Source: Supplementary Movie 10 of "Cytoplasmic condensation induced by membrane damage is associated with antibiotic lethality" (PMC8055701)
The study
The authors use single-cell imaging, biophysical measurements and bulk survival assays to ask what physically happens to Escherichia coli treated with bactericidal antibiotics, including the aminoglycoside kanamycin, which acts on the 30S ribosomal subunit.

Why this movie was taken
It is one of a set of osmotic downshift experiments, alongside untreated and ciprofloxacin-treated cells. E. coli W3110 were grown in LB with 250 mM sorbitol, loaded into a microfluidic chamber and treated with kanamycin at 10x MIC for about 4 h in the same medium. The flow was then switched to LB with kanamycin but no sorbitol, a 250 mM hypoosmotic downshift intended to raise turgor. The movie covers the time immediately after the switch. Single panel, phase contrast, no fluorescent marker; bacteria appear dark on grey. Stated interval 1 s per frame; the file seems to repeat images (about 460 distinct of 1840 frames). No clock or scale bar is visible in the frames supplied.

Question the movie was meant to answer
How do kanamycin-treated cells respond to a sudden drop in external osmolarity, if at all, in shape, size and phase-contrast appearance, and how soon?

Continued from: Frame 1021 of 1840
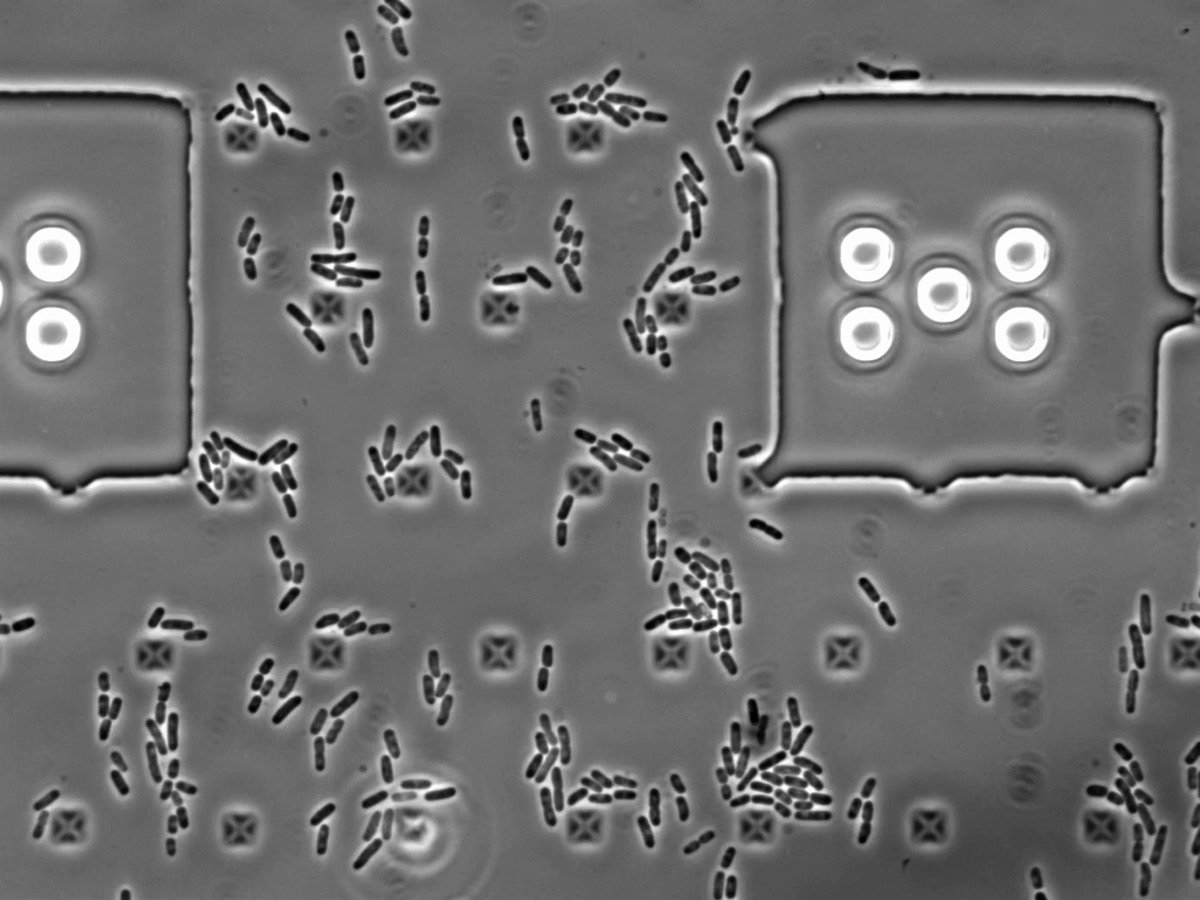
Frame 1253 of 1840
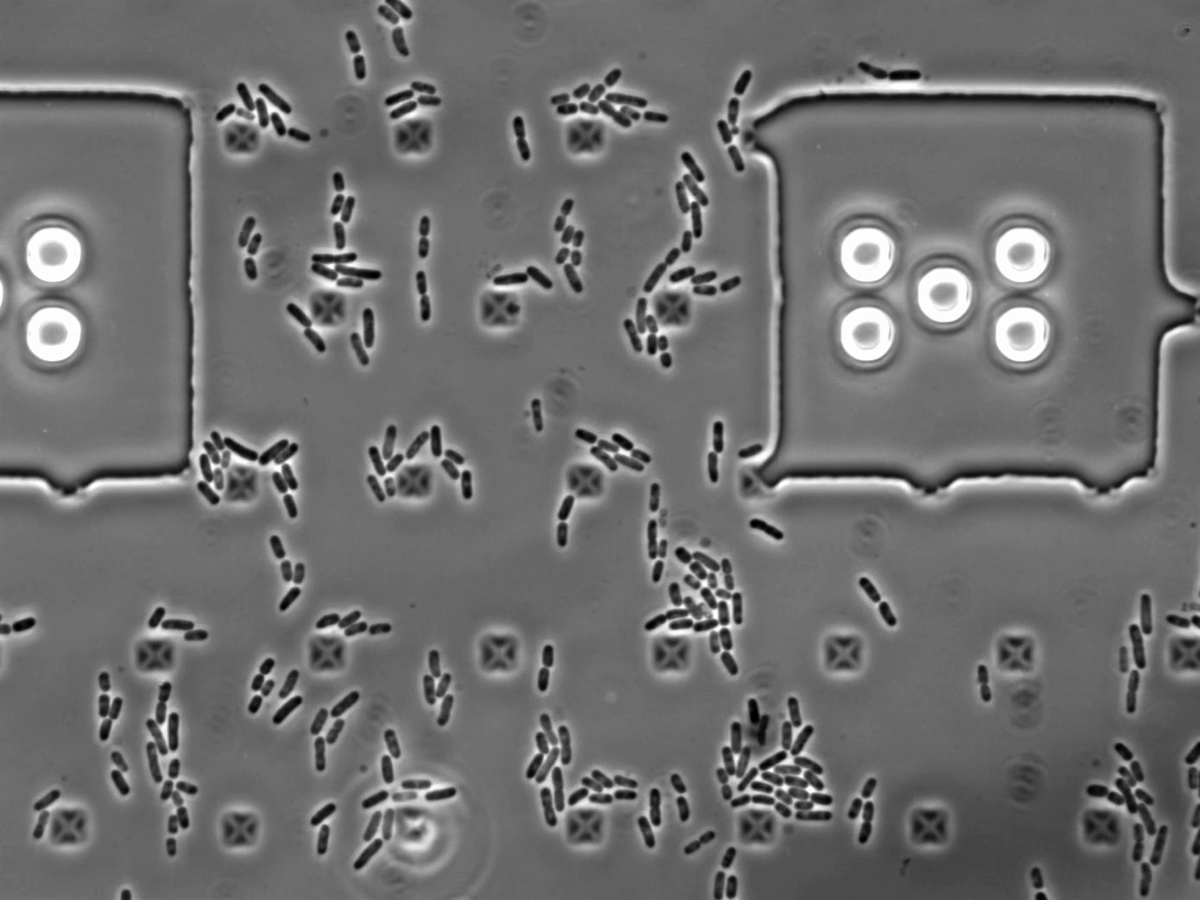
The kanamycin-treated cells keep losing phase darkness at a nearly steady volume, over about a minute or up to nearly 4 min. More than four in five rods become paler, by 2% on average and by up to 8 or 9% in the fastest, so the typical cell is now roughly a tenth paler than at the start while a few are unchanged. Rods keep their contacts, and I can follow no cell that swells, recovers or bursts.

Healthy E. coli recover their volume within about a minute of a downshift [PMC8372035], by closing off a brief swelling. These cells show instead a slow, one-way and unequal fading, which looks like contents leaking out rather than osmotic adaptation.

The pale rod beside the dark chain still has its rod outline although it has probably lost contents, a reminder that a peptidoglycan wall can keep its shape with little turgor. The straight sides of its neighbours therefore show intact walls, not walls under load. The unchanged chains further support arrested growth.

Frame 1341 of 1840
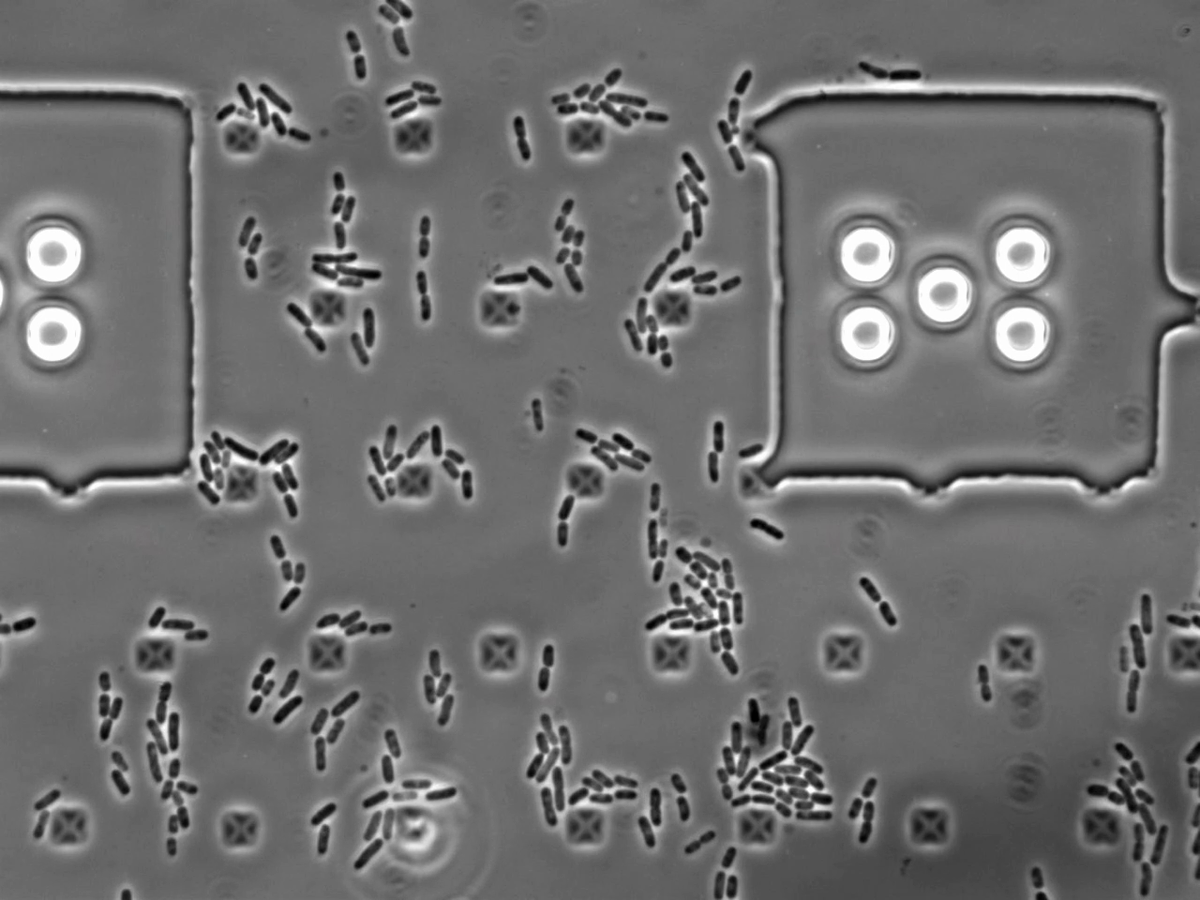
The kanamycin-treated cells show no burst over 22 s, or up to about 90 s. Rods in pairs, chains and packed clusters keep their outlines and contacts, the pale rod beside the dark chain persists, and no cell bulges or blebs. Most rods look a further 3% paler, but the chamber's edges soften at the same time, so much of that is focus drift and I would not read it as faster loss of contents.

The number of cells makes the absence of lysis informative. With something like 200 rods in view and no burst seen since the start, the fraction bursting over this period is probably no more than 1–2%. Even if many inner membranes are leaking, the peptidoglycan therefore seems to be holding nearly everywhere. That limit covers the shock only if the sorbitol-free medium has arrived, which nothing here marks.

Survival is a separate matter: a cell can keep its wall while losing contents and the ability to grow, so these rods need not be alive.

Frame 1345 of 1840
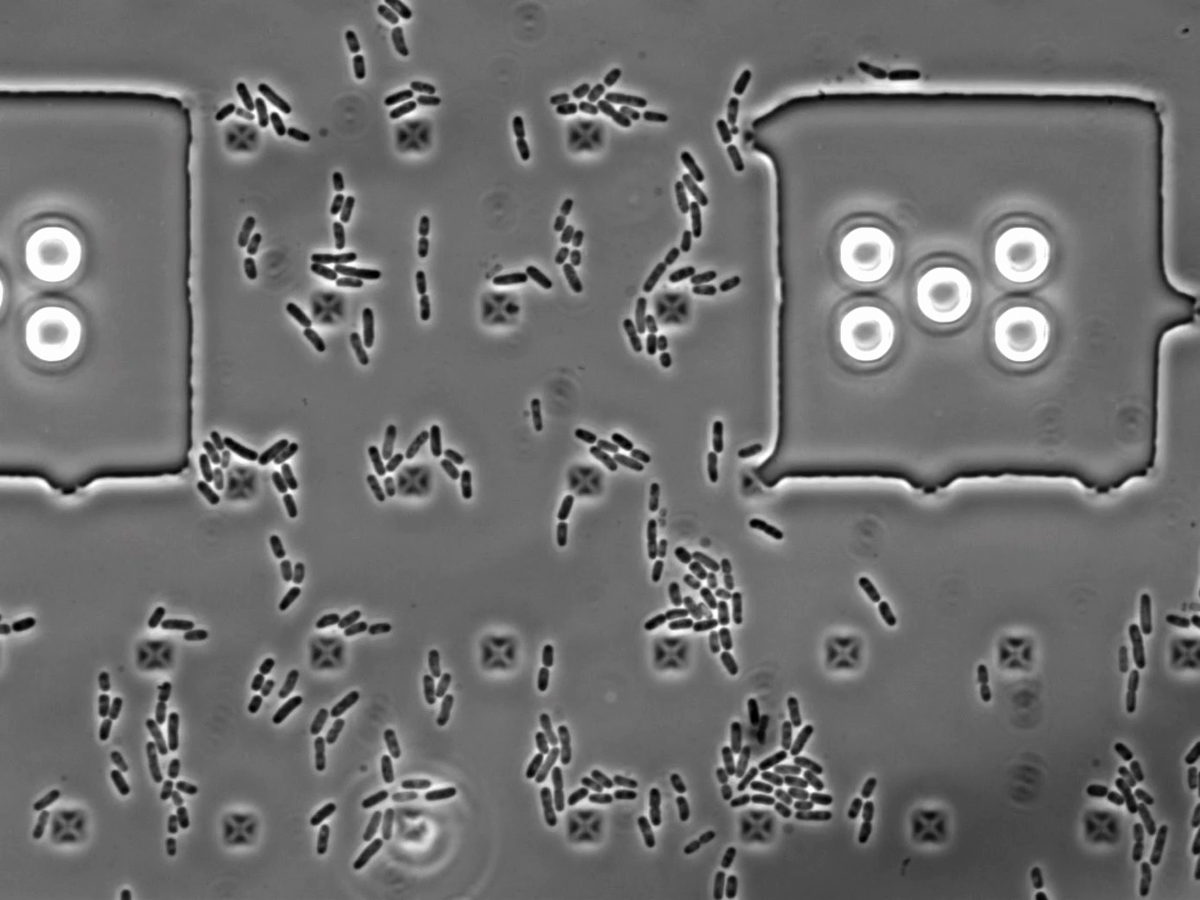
The kanamycin-treated cells show no biological change over this step of one to four seconds. Isolated pairs, chains and packed clusters keep their lengths and contacts, the pale rod beside its dark neighbours persists, and no cell swells, blebs or bursts. The cells shift minutely along with the chamber's fixed structures, so this is not expansion.

Focus sharpens in the same step, which makes most rods look slightly darker and brings out dark and pale patches inside many of them. Faint specks near the cells also become clearer, but I find none that travels through the open fluid, so they give no evidence about flow.

With focus restored close to that of the first image, the typical rod is still about a tenth paler than at the start, so the fading is a real change in the cells and not a product of drift. Low turgor, a load-bearing wall and earlier solute release all still fit the absence of swelling.

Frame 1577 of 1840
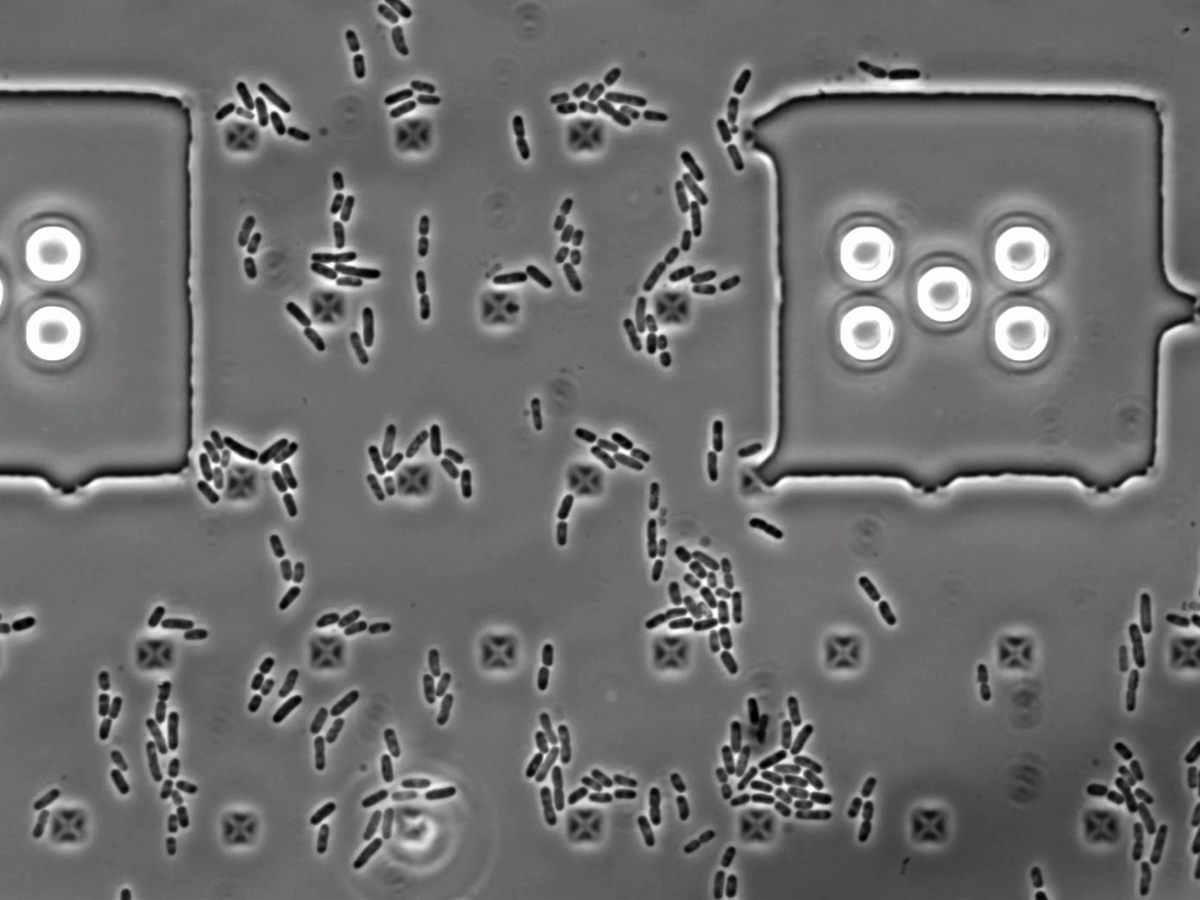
The kanamycin-treated cells hold a steady volume through nearly another minute, or up to nearly 4 min, and the average phase darkness hardly changes in this interval. A few rods still fade by 2 to 3%. Rods in pairs, chains and clusters keep their contacts, the pale rod beside its dark neighbours persists, and I can follow no cell that swells, shrinks abruptly or bursts. Many interiors look patchier, with small dark and pale zones, which could be cytoplasm thinning unevenly or gathering into denser regions.

The cells are not dividing either. Untreated cells given the same downshift grow and divide visibly within fewer frames, yet I see no cell newly split here. Growth and division both therefore appear stalled, as expected if kanamycin is disrupting protein synthesis.

There is no pre-shift image. If the medium changed just before recording began, a one-second swelling could already be over. The absence of swelling since then would still argue against slow volume recovery or delayed bursting, but would not show that swelling never occurred.

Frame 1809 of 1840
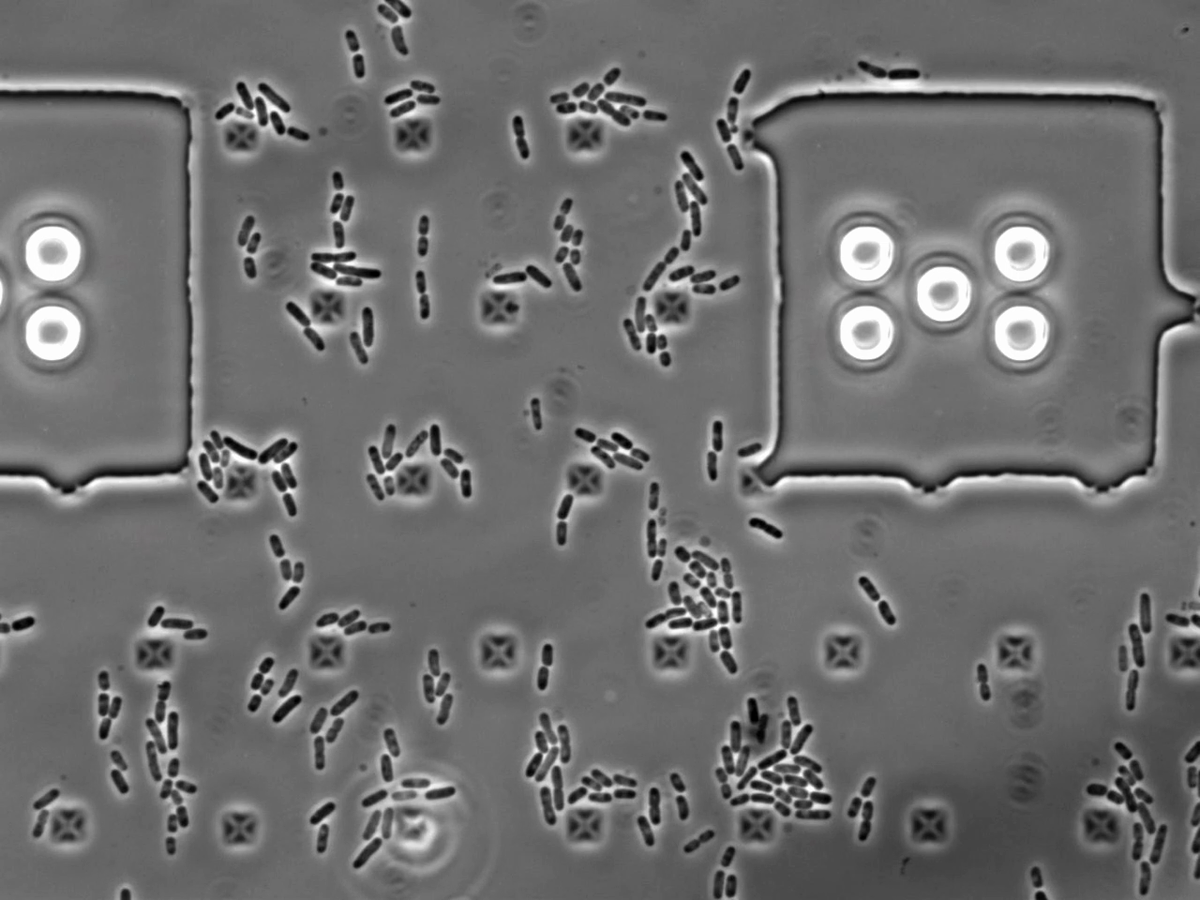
The kanamycin-treated cells resume their slow fading over about 58 s, or up to nearly 4 min. More than four in five rods become paler, by 1 to 2% on average and by up to 6 or 7% in a few, with focus steady. Isolated pairs, chains and packed clusters keep their contacts, the pale rod beside its dark neighbours holds its shape, and I see no cell swell, divide, bleb or burst.

Nearly the whole movie has now passed, so a late-arriving shock is hard to sustain, although nothing marks the exchange. The unevenness inside some rods also persists. If external sorbitol alone had drawn their cytoplasm back behind an intact membrane, its removal should have allowed refilling.

Untreated cells given the same shift lengthen by about 3% at once and stay dark. These cells do neither. A leaky inner membrane inside a sound wall explains both the missing swelling and the gradual loss of contents better than a brief stretch that went unseen, though a response before the first image remains possible.

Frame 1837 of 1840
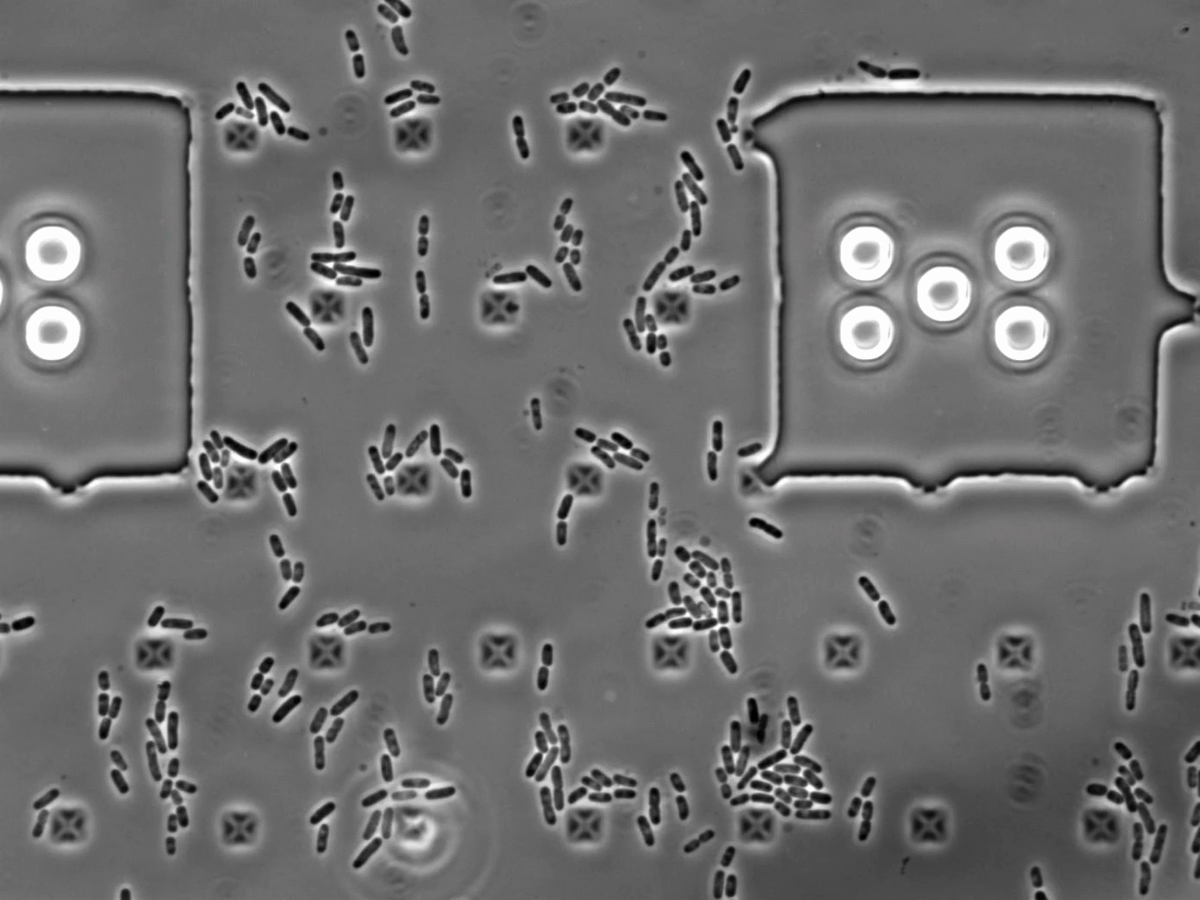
The kanamycin-treated cells end the movie unswollen but paler than they began. Little changes in these last 7 s, or up to 28 s, yet with focus close to the first image the typical rod has lost about 13% of its phase darkness. About four in five rods are more than 5% paler and a quarter more than 20%, while a few are unchanged. Average length is about 2% shorter and an isolated four-cell file has drawn in by about 3%. None bulges, blebs or bursts.

Losing darkness while shortening slightly cannot be dilution by incoming water, and a medium without sorbitol should have made cells darker. Contents are therefore probably leaking out through damaged inner membranes while the wall holds. Sorbitol and small solutes crossing such membranes would also explain why little turgor built up. This remains a guess.

The downshift need not be the cause: in a companion movie without one, kanamycin-treated cells also lose phase darkness, over hours and at different times. The surviving walls do not show that the cells are alive.

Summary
*E. coli* builds turgor by holding solutes behind its inner membrane, and peptidoglycan bears that pressure. Removing sorbitol should draw water in within about a second, stretch the wall and open channels that release solutes. The kanamycin-treated cells do not swell: average length stays within 1% of the start up to frame 521 and ends about 2% shorter, with no bulge, burst or division. They do slowly become paler. The typical rod has lost about 1% of its phase darkness by frame 521, about 10% by frames 1253 to 1345 and about 13% by 1837, and about a quarter lose more than 20% while a few lose none. Chamber edges have the same contrast at the end as at the start, so this is not focus; the sudden shared changes near frames 525, 661, 837 and 1345 are. Fading without expansion suggests contents leaking through damaged inner membranes inside intact walls. That is inference. The total time is about 460 s if distinct images are 1 s apart, or about 31 min if every file frame is. The second is likelier, because untreated cells in the companion movie double every 20 to 27 min only when counted that way. Growth has stopped on either reading.

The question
The cells show no detectable swelling and no bursting, but a gradual, cell-by-cell loss of phase darkness with very slight shortening (frames 1, 521, 1017, 1345, 1837). Untreated cells given the same downshift lengthen about 3% within roughly the first 30 frames, so a normal response would have been seen unless it ended before frame 1. The fading has no clear onset: it is barely measurable by frame 521 and continues to the end, far slower than water entry. The movie answers the question in part. No pre-shift image or tracer marks the medium exchange, and kanamycin-treated cells without a downshift also fade over hours in another movie of the set, so the fading cannot be credited to the shock.

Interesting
Cells fade at very different rates. The two lower cells of the dark chain lose roughly a tenth of their darkness between frames 785 and 825, while most others change little. Leakage probably begins at a different moment in each cell. Propidium iodide and single-cell dry-mass imaging, followed from drug addition, would test it.

Some rods have paler regions between or beside darker ones, and interiors look patchier by frames 1577 to 1837. It could be cytoplasm withdrawn from the wall or condensing unevenly, or nucleoid organisation. Failure to refill suggests a leaky membrane. Cytoplasmic GFP with membrane and DNA dyes would separate these.

The pale rod beside the dark chain keeps its outline and does not fade further. It had probably lost contents before recording while its wall survived. I am moderately sure.

Granules lie beside the file above the central cluster and beside cells at the edge of the view, all present in frame 1. One of the latter swings round between frames 573 and 585 without any change in the cells. They could be shed envelope, leaked material or debris; I am unsure. Membrane and protein dyes, with a cell-free flow control, would help.

